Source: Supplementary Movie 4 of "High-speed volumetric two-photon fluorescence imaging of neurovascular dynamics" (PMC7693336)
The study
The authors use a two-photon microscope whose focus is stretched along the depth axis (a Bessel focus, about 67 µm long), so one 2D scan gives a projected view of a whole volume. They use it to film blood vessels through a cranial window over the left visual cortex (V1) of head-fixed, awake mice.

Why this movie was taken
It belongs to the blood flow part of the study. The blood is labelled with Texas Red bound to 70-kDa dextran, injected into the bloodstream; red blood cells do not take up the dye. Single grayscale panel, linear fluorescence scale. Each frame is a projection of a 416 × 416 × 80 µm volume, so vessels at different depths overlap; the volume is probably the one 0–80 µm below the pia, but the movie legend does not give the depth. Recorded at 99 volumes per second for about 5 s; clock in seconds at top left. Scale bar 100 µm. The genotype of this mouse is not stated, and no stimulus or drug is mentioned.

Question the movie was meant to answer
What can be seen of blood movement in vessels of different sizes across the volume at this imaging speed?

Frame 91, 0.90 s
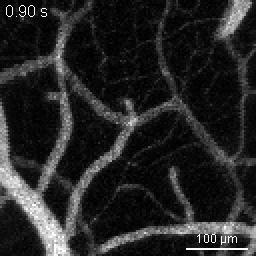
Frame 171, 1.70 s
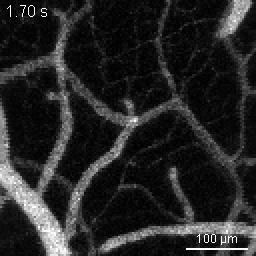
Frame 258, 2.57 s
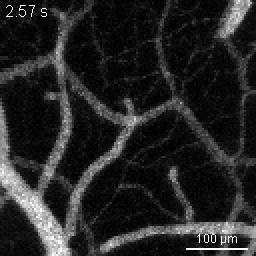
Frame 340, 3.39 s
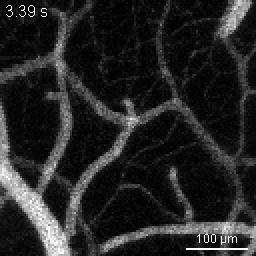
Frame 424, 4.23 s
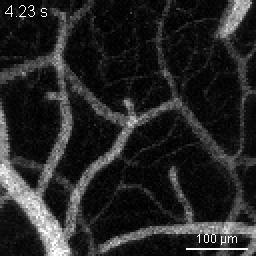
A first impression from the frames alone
One unprompted dilation and recovery, confined to the arterial side. The background mentions no stimulus. The notes' measurements show this vessel widening from about 14 to 15.7 µm between about 1.0 and 1.9 s and returning by about 3.6 s. Its side vessel widens by about 5%, while the trunk and its two branches hold their width. The time course is much slower than a heartbeat and fits smooth-muscle relaxation and recovery. Spontaneous neural activity, arousal, a small movement of the animal or one vasomotion cycle could each be the trigger; the movie reports none of them. One event cannot show a rhythm.

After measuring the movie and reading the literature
One small brain artery briefly widens and recovers
In a five-second film of an awake mouse's brain surface, one small artery and its diving side branch widened by about 2–8% for under two seconds and recovered, while ten measured stretches of other vessels did not, an ordinary kind of event that the same paper already plots in other recordings.

What was not tested comes first. The movie records no neural, pupil, movement or blood-pressure signal, so neither the trigger nor the part played by muscle can be shown. Only one arterial tree and one event were measured.

What is seen is clear. The horizontal vessel along the bottom of the field and the blunt-ended branch rising from it widened once and recovered. All three segments of these two vessels took part; none of ten segments of other vessels did. The left part went from 14.3 to 15.3 µm and the branch from 11.7 to 12.3 µm. The middle widened by only 2%, though it brightened by 7–8%. Widening began just before 1 s, peaked near 1.9 s and ended by about 3.5 s. The first reader's 15.7 µm is a little high.

Artefacts do not explain it. A map of every pixel picks out only these vessels. Remaining image shifts are 0.1–0.2 µm slowly and at most 0.4 µm between frames, and an injected 5% widening was recovered as 4.4%. The veins did dim by about 1%, which agrees with the opposite changes of arterioles and venules in the paper's Fig. 3f–g.

The vessel is probably an arteriole. Its branch dives into the cortex in the depth-coded Fig. 5b, with flow towards the blunt end, weakly measured. The comparison branches flow into the trunk and so are venules. A bright blunt-ended vessel at top right carries blood outwards from its end and is probably a venule too. Flow in the horizontal vessel itself could not be read.

The image is steady, but the authors registered such series, so an animal movement cannot be excluded. Arousal, local neural activity or one vasomotion cycle are equally possible. Heart rate could not be followed.

By brightness, arterioles vary repeatedly in Movies 2 and 3 and veins much less. Width measurements there were unreliable and partly disagreed.

The paper uses this field only for flow speed, but plots the same kind of event in Fig. 3d, Supplementary Fig. 3 and Fig. 4. Evoked dilations in awake mice have the same size and tempo (PMC7481125), and spontaneous ones follow fidgeting and arousal (PMC8802326). Hints that the branch leads its parent and that two venules speed up are too weak to claim. The finding is sound but ordinary.

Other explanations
Lateral motion (<2%): veins shift by up to 0.2 µm but keep width.
Axial motion (about 3%): cyan-coded veins at similar depth do not follow; a small axial share in the diving left end is not excluded.
Dye, laser or display (<1%): no common gain change.
Passive distension by blood pressure (about 5%): not testable; heart rate was not trackable.
Trigger: arousal, a small or larger movement, local neural activity and one vasomotion cycle are all possible; no ranking is supported. The Methods say functional series were registered for lateral motion before analysis. Whether this movie is registered is not stated, so its steadiness does not exclude an animal movement.

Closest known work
Nearest: PMC7693336 (source; opened): spontaneous arteriolar dilation with little venous change, awake mice, same method. Left as new: only that this field also had one event.
PMC7481125 (opened): awake pial arteries dilate 7.5% on average, peak 1.3–2 s after a 0.3-s whisker stimulus, propagating at 1.15 mm/s. Same size and tempo; evoked, not spontaneous.
PMC8802326 (opened): fidgeting and arousal drive much of spontaneous arterial dilation; those signals are absent here.
PMC8270975 (opened): penetrating 8% and pial 6% evoked dilations, with variable onset order.
PMC7441569 (opened): dilation displaces brain tissue; relevant to the 0.1–0.2 µm shifts only.
PMC7758068 and PMC7556878: abstracts only. PMC3100929 could not be opened.

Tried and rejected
- Heart rate near 1 s: an 11.5 Hz line overall, but 1-s windows gave only the 7-Hz band edge.
- One-sided wall movement (left lower edge +0.87, upper 0.14 µm): the coarse pixel grid can hide an edge; not claimed.
- Flow in the horizontal vessel: no better than shuffled.
- Widths in Movies 2 and 3: several fits failed or disagreed; not used as support.
- No-body-movement argument from the steady image: dropped, since the series may have been registered.
- Undershoot: not separable from drift.

